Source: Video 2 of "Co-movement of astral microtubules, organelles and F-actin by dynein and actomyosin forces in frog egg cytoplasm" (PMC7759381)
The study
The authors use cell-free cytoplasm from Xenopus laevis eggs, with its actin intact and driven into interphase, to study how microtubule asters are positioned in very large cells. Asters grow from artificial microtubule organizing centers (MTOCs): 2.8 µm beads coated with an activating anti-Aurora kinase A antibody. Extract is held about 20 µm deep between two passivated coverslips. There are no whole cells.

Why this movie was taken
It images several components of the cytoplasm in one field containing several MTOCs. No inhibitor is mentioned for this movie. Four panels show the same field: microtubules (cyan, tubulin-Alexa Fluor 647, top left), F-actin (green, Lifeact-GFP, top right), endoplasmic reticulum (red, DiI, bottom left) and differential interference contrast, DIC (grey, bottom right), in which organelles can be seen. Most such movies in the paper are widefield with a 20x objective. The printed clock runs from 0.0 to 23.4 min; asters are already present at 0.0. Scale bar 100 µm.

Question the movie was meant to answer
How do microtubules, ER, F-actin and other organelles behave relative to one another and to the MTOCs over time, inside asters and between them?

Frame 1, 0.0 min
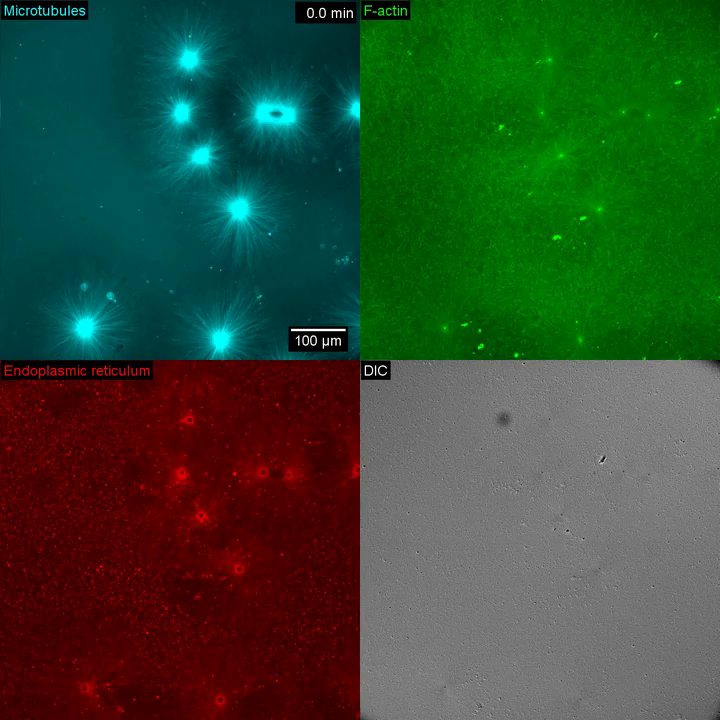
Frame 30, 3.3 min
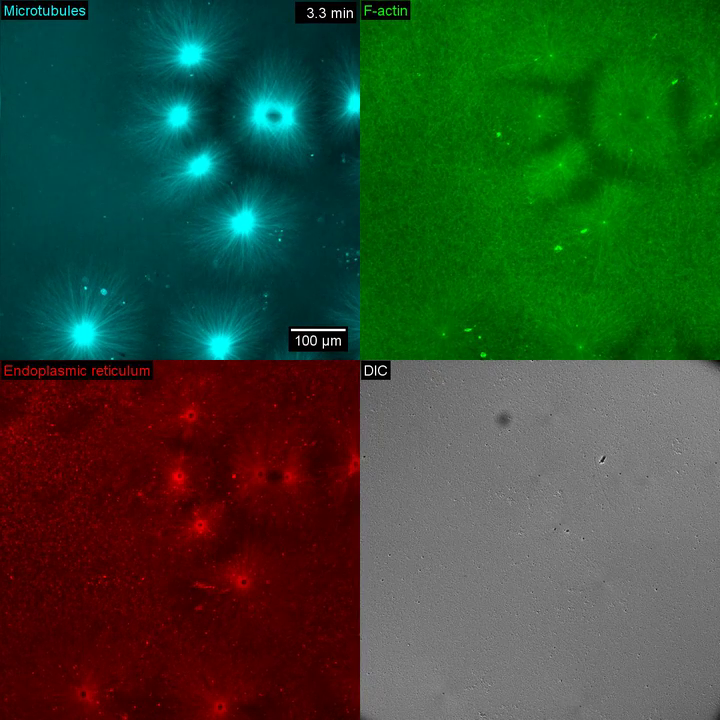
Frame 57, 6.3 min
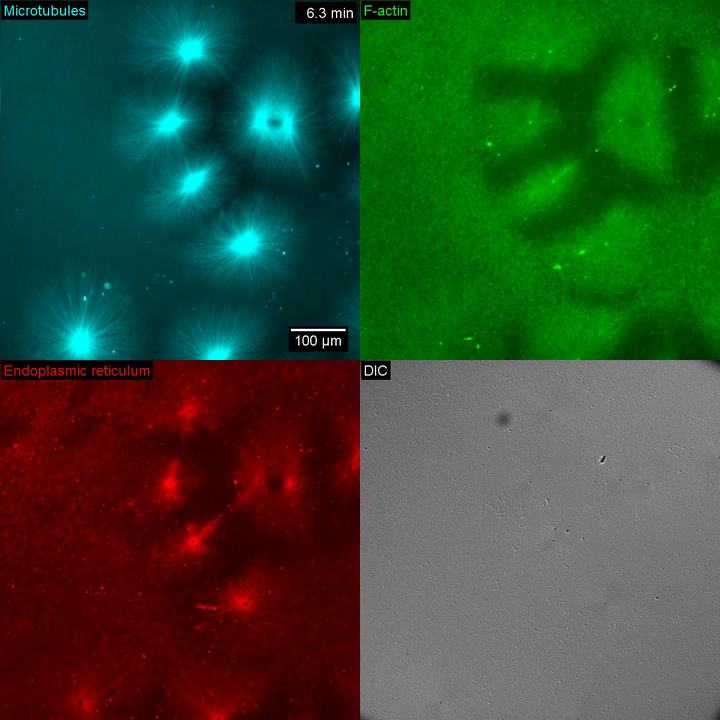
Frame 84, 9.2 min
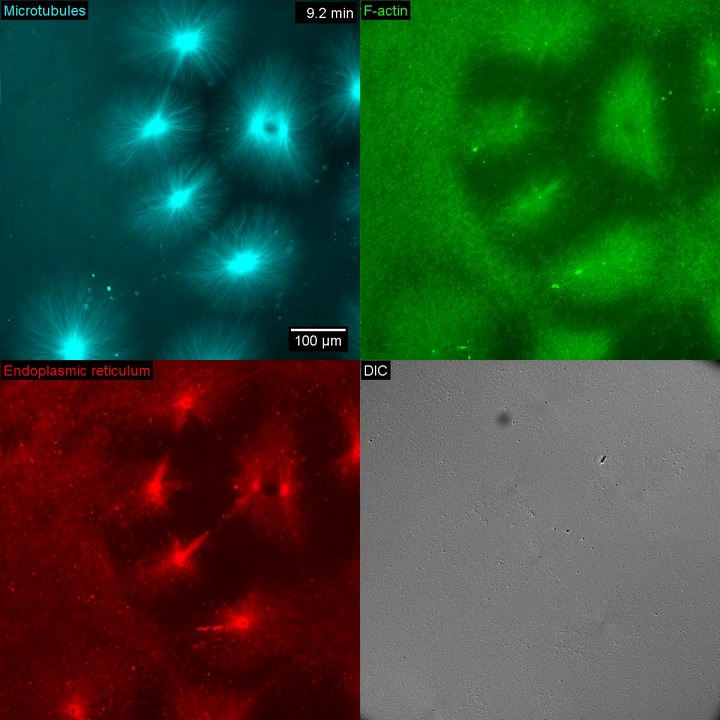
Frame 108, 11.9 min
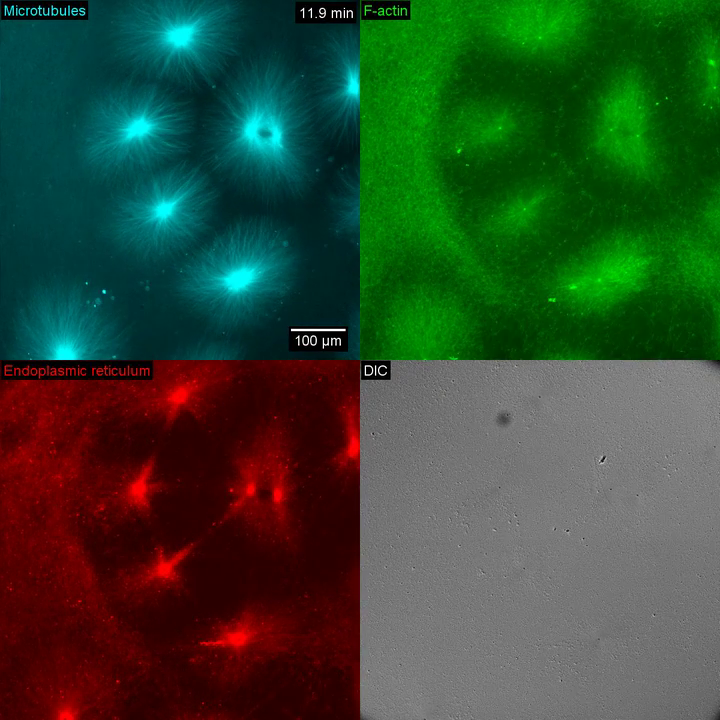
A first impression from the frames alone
Two MTOCs about 45 µm apart never separate, and the component-poor core between them stalls and refills. Seen: every other neighbouring pair moves apart behind an F-actin-poor border. These two beads share one array and one actin island, and end near their starting spacing (about 44 µm, after a small rise near 5-6 min). The core between them is poor in microtubules and ER and mildly poor in F-actin from the start. It enlarges, stops growing by about 5 min, and later refills with F-actin and then ER, while the ER cores stay as two lobes. Established: antiparallel overlap between asters can recruit Aurora B and clear F-actin. Inference: there may be a minimum spacing below which an overlap zone cannot mature or reach the rim, so the pair acts as one mechanical unit. A reversible, abortive boundary would be more informative than a simple failure to start one. The refilling argues against a fixed solid object or bubble filling the core.

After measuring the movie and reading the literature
Close bead pair never separates; hole between refills
In this movie one pair of microtubule-organizing beads about 47 µm apart travels together as one aster while the other tracked asters spread out, and the organelle-poor spot between the two grows for a few minutes and then fills in; the paper already tracks this pair and plots other close pairs that lack an Aurora B boundary.

The deciding marker is missing. This movie has no label for the chromosomal passenger complex (CPC, containing Aurora B), so whether a boundary ever began between these two beads cannot be tested directly.

In this extract, asters that meet usually build a CPC boundary, lose F-actin there and move apart. One pair here does not. The beads start 47.3 µm apart, reach 52.5 µm at about 6 min and end at 44.3 µm, while travelling 88 µm together. All 14 other combinations of the six tracked beads end wider. The core between the beads is poor in microtubules, ER and, mildly, F-actin. It grows until about 4 min in microtubules and 6 min in ER, then fills. Relative F-actin recovers about 4 min before ER.

Three measurements weaken the idea of a reversible boundary. At four true boundaries in the same field, F-actin falls from 104-122 to 60-66 display units; in the core it rises from 98 to 153. The late ER gain resembles that around single asters at the same distance, so glow and spreading lobes contribute. In Figure 2A, other bead clusters show the same dark cores with CPC on their outer borders and no CPC line inside. One measurement goes the other way: early core microtubules are lower than around single asters at equal distance, which is unexplained.

Joint movement of close beads is already in the paper. Figure 3 tracks both beads of this pair. Figure 2C plots neighbours without a zone; in control all but one start at or below about 60 µm, with peak speeds of about 1.2-2.2 µm/min. This pair, at 1.34 µm/min, fits.

A strict minimum spacing fails. In Figure 1E,F a pair about 46 µm apart at 2 min ends about 122 µm apart with an F-actin-poor zone. That time is earlier than this movie's start, so the comparison is imperfect, but spacing alone does not fix the outcome. Pressure from neighbours or timing may matter (untested).

My reading: no mature zone forms and the beads share one aster (about 80%). That the core is a pocket emptied of ER early and filled as the aster matures is weaker (about 50%). What remains undescribed, in the passages I read, is the core's time course in one pair. Two older papers likely to discuss spacing could not be reached. Imaging CPC, F-actin and ER by confocal in many close pairs from the first minute would settle it.

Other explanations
Abortive, reversible Aurora B zone (reader's reading): about 10%. For: all three components are relatively low and the pair opens 5 µm while the core enlarges; core microtubules are below single asters. Against: core F-actin never falls, while 4 of 4 real zones lose it; no CPC line in equivalent cores in Fig 2A. Those are other beads at one time, so a brief or weak signal is not excluded.
Fixed minimum spacing near 45 µm: about 5%. Against: Fig 1E,F, about 46 µm at 2 min, about 122 µm at 17.6 min with an F-actin-poor zone. A bias with spacing stands (Fig 2C). Caveat: 2 min is earlier than this movie's start at 8 min, and this pair's spacing before 8 min is unknown.
Boxed in by neighbours on both sides, or bead strength and timing: possible reason why this pair differs from Fig 1; about 30% as a contributor, untested.
Object or bubble: under 5%. The core travels with the pair, changes shape, refills and shows no DIC body.
Physical tether: under 5%; spacing varies 44-53 µm and no link is seen.
Glow and display scaling: explains much of the late ER refill, not the early enlargement or the constant spacing.

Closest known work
Nearest: PMC7759381 (source, opened). Same: this pair tracked in Fig 3, no-zone close pairs in Fig 2C, similar cores in Fig 2A. Left as new: only the time course of the core in one pair.
PMC12516129 (opened at passages): summarizes earlier work that antiparallel bundles lower microtubule density in an Aurora B-dependent way and that Aurora B beads make round microtubule-depleted zones. Same: round depleted zones. Differs: those carry cytokinesis proteins and grow into borders.
PMC13640693 (preprint, opened at passages): midplane F-actin loss drives sister-aster separation; only isolated spindle-derived pairs analysed for separation. Differs: no non-separating close bead pair in the passages.
Nguyen 2014 and Field 2019, likely places for a spacing rule, were not returned by searches and are untested.

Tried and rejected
Automatic tracking of blue no-zone edges in Video 3 failed at about 7.7 µm per pixel; Fig 2B was read by eye instead. Videos 4 and 8 were opened for more close pairs and have none. DIC test for a body in the core: none found, but there was no positive control for a body in that test. Core/flank ratios alone overstated the refill; comparison with single asters corrected it. Raw F-actin at true zones was added as a positive control and counts against an abortive boundary. Searches for a published minimum spacing found nothing direct.

